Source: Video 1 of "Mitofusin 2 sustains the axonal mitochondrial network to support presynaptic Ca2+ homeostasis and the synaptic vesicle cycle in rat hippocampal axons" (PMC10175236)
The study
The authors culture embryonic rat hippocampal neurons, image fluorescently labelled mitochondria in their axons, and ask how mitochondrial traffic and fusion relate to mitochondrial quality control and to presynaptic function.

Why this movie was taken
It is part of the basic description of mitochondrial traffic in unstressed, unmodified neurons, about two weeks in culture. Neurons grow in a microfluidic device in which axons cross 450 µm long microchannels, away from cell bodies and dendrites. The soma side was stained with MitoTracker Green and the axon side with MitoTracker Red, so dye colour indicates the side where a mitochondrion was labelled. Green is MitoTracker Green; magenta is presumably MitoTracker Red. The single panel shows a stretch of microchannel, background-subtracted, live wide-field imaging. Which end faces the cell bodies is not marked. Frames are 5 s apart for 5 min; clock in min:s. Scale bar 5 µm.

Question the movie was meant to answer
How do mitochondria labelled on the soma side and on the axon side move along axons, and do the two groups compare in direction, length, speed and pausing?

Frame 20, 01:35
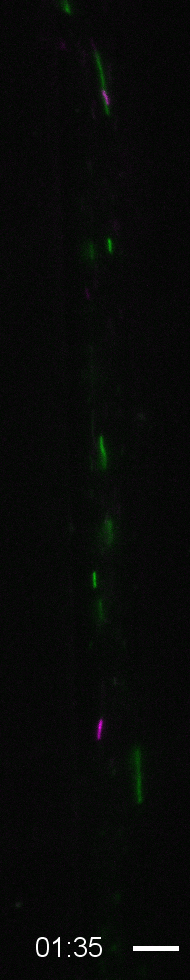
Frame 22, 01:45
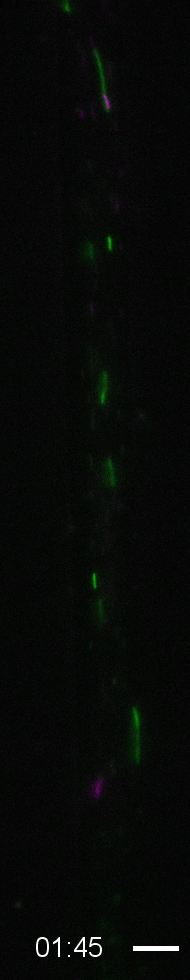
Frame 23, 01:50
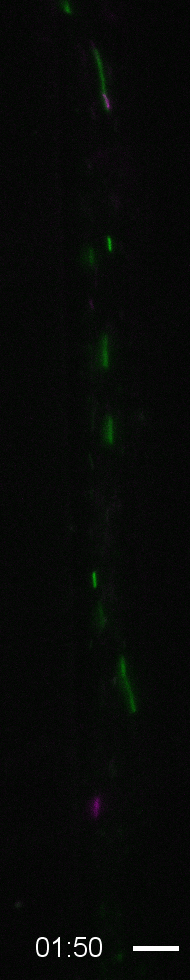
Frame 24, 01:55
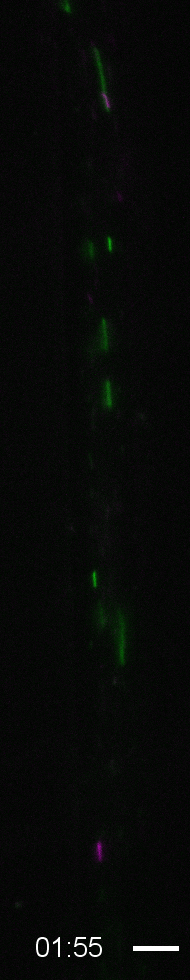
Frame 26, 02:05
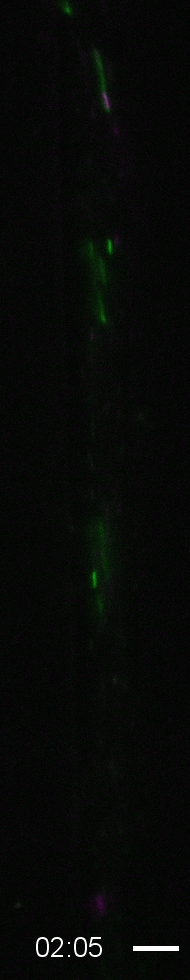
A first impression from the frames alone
Soma-labelled thread acquires axon-side dye after prolonged contacts, while brief crossings transfer nothing. The thread meets one axon-labelled mitochondrion from about 01:30 and a second head-on from about 02:15. The earlier measurement puts its axon dye from 02:25 at about six times the pre-contact level. The dye lies along the whole thread, moves with it and stays. Brief crossings at about 00:30, 00:35, 01:20 and 04:20 left both dyes separate. Even the long mitochondrion that overlapped an axon-labelled one around 03:15 left without detectable axon dye. Fast fusion followed by fission is known in axons (PMC6258764), but neither partner visibly gained soma dye. My inference is that contact duration or shared axon decides transfer. Leak between membranes or very unequal volumes could explain the one-way appearance.

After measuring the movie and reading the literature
Incoming mitochondrion probably fuses with dim resident, then splits
In one event, a long mitochondrion from the cell-body side gained axon-side dye within about 10 seconds of docking beside a dim stationary mitochondrion and overlapping a bright one, and later split off a two-coloured piece; this looks like ordinary fusion and fission, and which neighbour gave the dye, or whether contact time mattered, cannot be told.

A long soma-labelled mitochondrion enters this stretch of channel, stops near the far edge, backs up, and leaves a piece behind. It gains axon-side dye. The first reader proposed that prolonged contact with two bright axon-labelled mitochondria decided this. The gain is real in this one event; the source and the duration rule are not established.

Two tests came out against a firm account. While docked, the thread touches a dim resident at one end and overlaps a bright mitochondrion at the other, starting in the same frame, and its dye is flat between them. And there is one dye-gaining encounter, in a bundle where axon identity is unknown.

What is seen is clear. Thread red is 0.74 before docking, 4.2 docked and 5.5 after moving, although green falls. Control detections have red/green near 0.02. The red leaves when the thread leaves. It appears at 01:40, before the second bright mitochondrion arrives at 02:15, so that contact is unnecessary for the initial gain.

The missed element is a dim axon-labelled mitochondrion at the docking site from the first frame. At 03:10 the thread divides and leaves a 2.9 µm piece there. Its red and green edges agree within a few rows, and the dim body's old upper part is empty of red, while neighbours hardly move. I infer fusion with the resident, mixing, a shift and fission, at about 65%.

Against this, the resident zone is not visibly diluted and its dye looks too little for the whole thread. The bright mitochondrion may have contributed, by brief fusion or leak. It gains no detectable soma dye, and its 23% fading is within bleaching and focus. MitoTracker Red can move without mitochondria between cells.

Brief contacts do leave little dye: -1.0 to 3.0 in 22 readable frame-detections. But these are not independent, and non-productive meetings are expected: one contact in 14 fuses in cortical neurons.

The source paper uses Movie 1 for traffic. Its Figure 2F and Movie 2 show the same sequence with a redox probe; Figures 3 and 4 score two-dye overlap as fusion, with mixed effects of MFN2 knockdown. Moving-stationary fusion in axons is also known in Drosophila, and coupled fusion-fission in cortical axons. What remains new is one unannotated example with dye onset resolved to seconds. Matrix proteins in single axons would identify the donor.

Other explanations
A. Dye only from a bright mitochondrion (kiss-and-run or narrow pore), resident merely beneath, about 20%. For: dye budget; overlap frames 20-28. Against: no soma dye in the bright partner; its dimming not separable from bleaching/focus; resident's old position loses red. As an added contribution beside resident fusion it is likely but cannot be apportioned. 
B. Leak of unbound MitoTracker Red to a neighbouring membrane, about 12%. For: one-way appearance; MitoTracker Red transfers between cells without mitochondria (PMC10917768). Against: remnant edges and loss of red at the old position, which suggest a shared organelle but do not exclude leak. 
C. Separate faint mitochondrion beneath as the whole account, about 2%: one was there beforehand, but red spans the visible thread and leaves with it. 
D. Bleed-through, focus, scaling, <1%: same thread's red/green rises 0.016 to 0.11-0.22. 
E. Contact duration decides transfer: not testable, n=1 long contact; compatible with A or fusion.

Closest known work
Nearest: PMC10175236 (source; passages and figures opened), Fig 2F/Movie 2: same order of fuse, shift, mix, divide; differs in probe (roGFP) and place. What is left as new is only this one unannotated two-dye event in the microchannel, with onset resolved to 5-10 s. 
PMC4705540 (passages opened): Drosophila axons, 27 of 35 fusion/fission events between stationary and moving mitochondria; single label. 
PMC6258764 (passages opened): cortical axons, almost every fusion coupled to fission; mEos2. 
PMC3368829 (passages opened): motile organelle fuses with a stationary one, mitoKaede mixing; axon not distinguished. 
PMC4798454 (read whole): one contact in 14 fuses in cortical neurons, so non-transferring contacts are expected. 
PMC3981180 (passages opened): potential equilibrates between contiguous mitochondria without matrix exchange. 
PMC10917768 (passages opened): MitoTracker Red transfer without mitochondria, between cells.

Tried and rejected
Gradient along the docked thread to find the source: flat within noise. 
Donor loss as proof: 23% fall, but static residents and another bright mitochondrion also dim. 
Soma dye in bright partners: about -1 to 5 units before and after; the second one has 2.4-4.7 at frames 37-45 against -1.4 to 2.7 earlier, a small rise near noise that I could not separate from the passing green mitochondrion and neighbours. 
Dye budget: not closed (thread leaves the top edge, about 30% red decline, neighbour-biased background). 
Movie 3 tracking: no eligible objects. 
Two-contact scheme: dye is present before the second contact.

